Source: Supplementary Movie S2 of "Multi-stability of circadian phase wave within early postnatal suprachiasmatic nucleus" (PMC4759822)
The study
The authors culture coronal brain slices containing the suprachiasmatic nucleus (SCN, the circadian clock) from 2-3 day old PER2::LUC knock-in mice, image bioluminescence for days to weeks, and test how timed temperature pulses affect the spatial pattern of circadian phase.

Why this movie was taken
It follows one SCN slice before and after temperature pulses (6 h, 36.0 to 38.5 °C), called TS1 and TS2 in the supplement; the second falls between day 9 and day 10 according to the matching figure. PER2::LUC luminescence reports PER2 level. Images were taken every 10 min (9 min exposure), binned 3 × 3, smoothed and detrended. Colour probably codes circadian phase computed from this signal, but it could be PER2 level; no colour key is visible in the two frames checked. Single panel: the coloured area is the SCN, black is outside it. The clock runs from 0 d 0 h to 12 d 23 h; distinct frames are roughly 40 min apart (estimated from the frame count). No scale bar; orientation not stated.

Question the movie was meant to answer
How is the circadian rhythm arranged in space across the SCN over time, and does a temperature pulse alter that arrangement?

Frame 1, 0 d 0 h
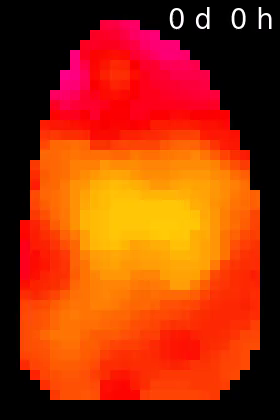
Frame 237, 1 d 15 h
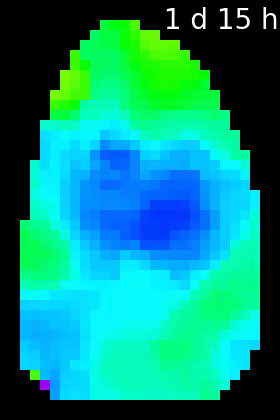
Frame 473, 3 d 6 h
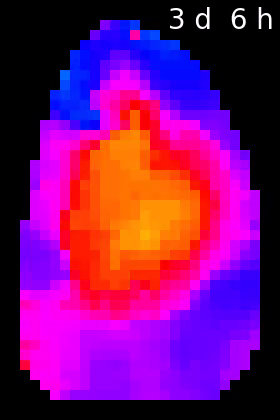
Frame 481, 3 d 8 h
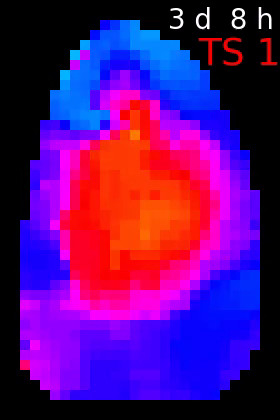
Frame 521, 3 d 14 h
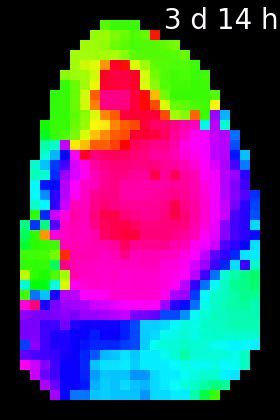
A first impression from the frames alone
Periphery appears to lap the core: synchrony may come after one whole extra cycle. Seen: the tapered end leads the core by about 4 h at the start, about 10 h before TS1 and about 15-16 h after it, then trails by a mostly shrinking gap and joins at near-synchrony. The opposite end also joins after passing antiphase. Followed continuously, both outer populations gain about a full cycle on the core. Inference: the later 'reversed' order need not be a new arrangement; it could be the same faster periphery further round the lap, with TS1 adding a jump to an existing drift and coupling capturing the populations when they meet. The lag wobbles within cycles, so the gain is not steady. This gives an alternative to TS1 causing synchrony.

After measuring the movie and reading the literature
Clock's core falls a full beat behind rim
In one cultured brain-clock slice, the core and four of six sampled outer regions look synchronised again by day 8, yet those four have shown nine daily PER2 phase peaks against the core's eight; the split opened near the first heat pulse, after three days of slow drift, but what caused it is untested.

What remains untested comes first. This is one slice, with no unheated control, no amplitude and no marked medium changes. The cause is therefore inferred; the count is seen.

The slice begins with its rim slightly ahead of its core and ends near synchrony. By day 8.75 the core has shown eight displayed PER2 peaks; four of six other counted regions have shown nine. By phase lead, five of eight outer regions gain one cycle, while the inner tip, right edge and bottom middle do not. In pixels, 328 of 758 end one cycle ahead and 396 level, tightly on whole numbers. The first reader's observation holds, but not for the whole periphery.

The lead was growing before heat: right tip .18 to .42 cycle in 78 h, with a core period of 25.7 h against 23.0-24.5 h in the outer regions. This oval wave was not stationary.

Was the pulse needed? Torn dorsal links number zero at sampled times to 82 h and 23 at 84 h, inside TS1. The core and inner tip were delayed while the left edge advanced. That favours heat acting on a drifting lead. Other measurements speak against a clean trigger. The left tip shows no step, the ventral lobes were delayed, and most of the separation came from the core and inner tip. Lead at 30 h already predicts dorsal lapping (AUC .868, against .956 just before TS1). One defect pair was present at 69 h, and the 12 h smoothing blurs timing. I put TS1 contributing to the dorsal slip at 70%, and both drift and TS1 being needed at 50%.

The ventral lap is weaker. Those lobes fell back to a lead of .2-.3, then ran at almost double speed near day 7. Filtering of a weak signal could make that peak.

The slip appears in one of three slices. In S1 the tip lead collapsed and 400 of 432 pixels kept the same count; in TTX-treated S3 the lead grew without heat but later counts are unreliable.

Fig. 3d plots the dislocations without remark. The group's later paper, PMC9203024, reports phase singularities born after shocks at these times and lasting about three days. What is left as new is the regional cycle count and the drift before heat: a modest new case of a known kind. Counting peaks with amplitude in the raw traces, and in unheated slices, would decide the rest.

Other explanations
Rivals for the dorsal slip; remaining 50% shared as follows.

1. Drift alone, TS1 incidental (the first reader's suggestion): 18%. For: drift precedes heat; lead at 30 h already predicts lapping; tip left has no step at TS1; in unheated S3 under TTX the tip lead grows from .07 to about .2 by day 4 and reads .40-.76 on days 5-7, though the core reference is then incoherent. Against: tears appear near the pulse, and the inner tip moves backwards then. An unheated slice would settle it.

2. TS1 alone, drift irrelevant: 20%. For: the authors' mechanism, and the two-branch shifts. Against: prior lead sorts dorsal pixels.

3. Filter or Hilbert artefact: 5% for the tip, 30% for the ventral lobes. For: 12 h fit, 24 h detrending; ventral speeds of 1.8-2.0 cycles/day and a 0.7 d peak interval near day 7; right edge even runs at -1.41 and +2.52 cycles/day. Against for the tip: peaks .94-1.11 d apart and coherence at least .85 in tip right; tip left dips to .72 at 58 h.

4. Medium change, repositioning or stack alignment every 2-3 days at unmarked times: 7% as the main cause, more as a contributor. A neonatal study found medium exchange shifted Bmal1 but not Per2 rhythms.

5. Naming: 'core dropped a beat' and 'rim gained one' are the same count. Core has two 1.22 d intervals, so the reader's 'faster periphery' is not established.

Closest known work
Nearest: PMC9203024 (opened, selected passages). The same group re-analyses its earlier heat data with shocks at 3.3 and 9.6 d, which match this movie. It reports phase singularities created after the first shock, living about 3 days, and none after the second. Same: defects born and lost. Left as new: the per-region peak count, 9 against 8, and the lead already drifting before the pulse; neither appeared in the passages I read. Moving defects change local cycle counts (established knowledge), so the slip is implicit.

PMC4759822 (source, opened): same slice; bubbles and resynchrony stated, slip plotted only.

PMC9578605 (opened, passages): rat SCN has short- and long-period regions with waves from short to long. Explains a growing lead; no lap in the passages read.

PMC6170461 (opened, passages): cites a faster dorsomedial SCN; medium-exchange shifts in neonatal slices.

PMC4489020 (opened, passages): long days dissociate shell and core, which resynchronise later. It cites Evans 2013 (Neuron), which I could not find openly; whether that work already shows laps is unchecked.

PMC3510091, PMC3017566, PMC9543151: openings only.

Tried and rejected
1. Repeated or spliced frames: no jump above 25 grey levels. This would not exclude a smoothed stack join.
2. Unwrap noise: +2 and -1 pixels (34 of 758) lie on edges and seams; smoothing and raw agree on 86% only; the large patches survive.
3. Whole periphery laps: rejected, 3 of 8 outer regions do not.
4. Steady lap: rejected; ventral lobes retreat to .2-.3, left edge to .52.
5. TS1 dispensable for the tip: not supported but not excluded.
6. TS1 as a clean step in every lapping region: rejected; tip left has none and the bottom lobes are delayed.
7. Repeat in S1: absent. Its tip goes from .40 ahead to -.23 and back to 0. S3: core box incoherent, sheet counts scatter from -2 to +4.
8. Simulations: S4 and S5 carry whole-cycle seams; S6 ends with 276 of 3240 points a cycle off. No core/rim structure, and hue steps are coarse, so not used.
9. Days 12-13: leads rise slightly; perhaps renewed drift or filter edge; not used.
10. Not run, call limit: raw-phase tear timing, spatial-block test of lead as a predictor.

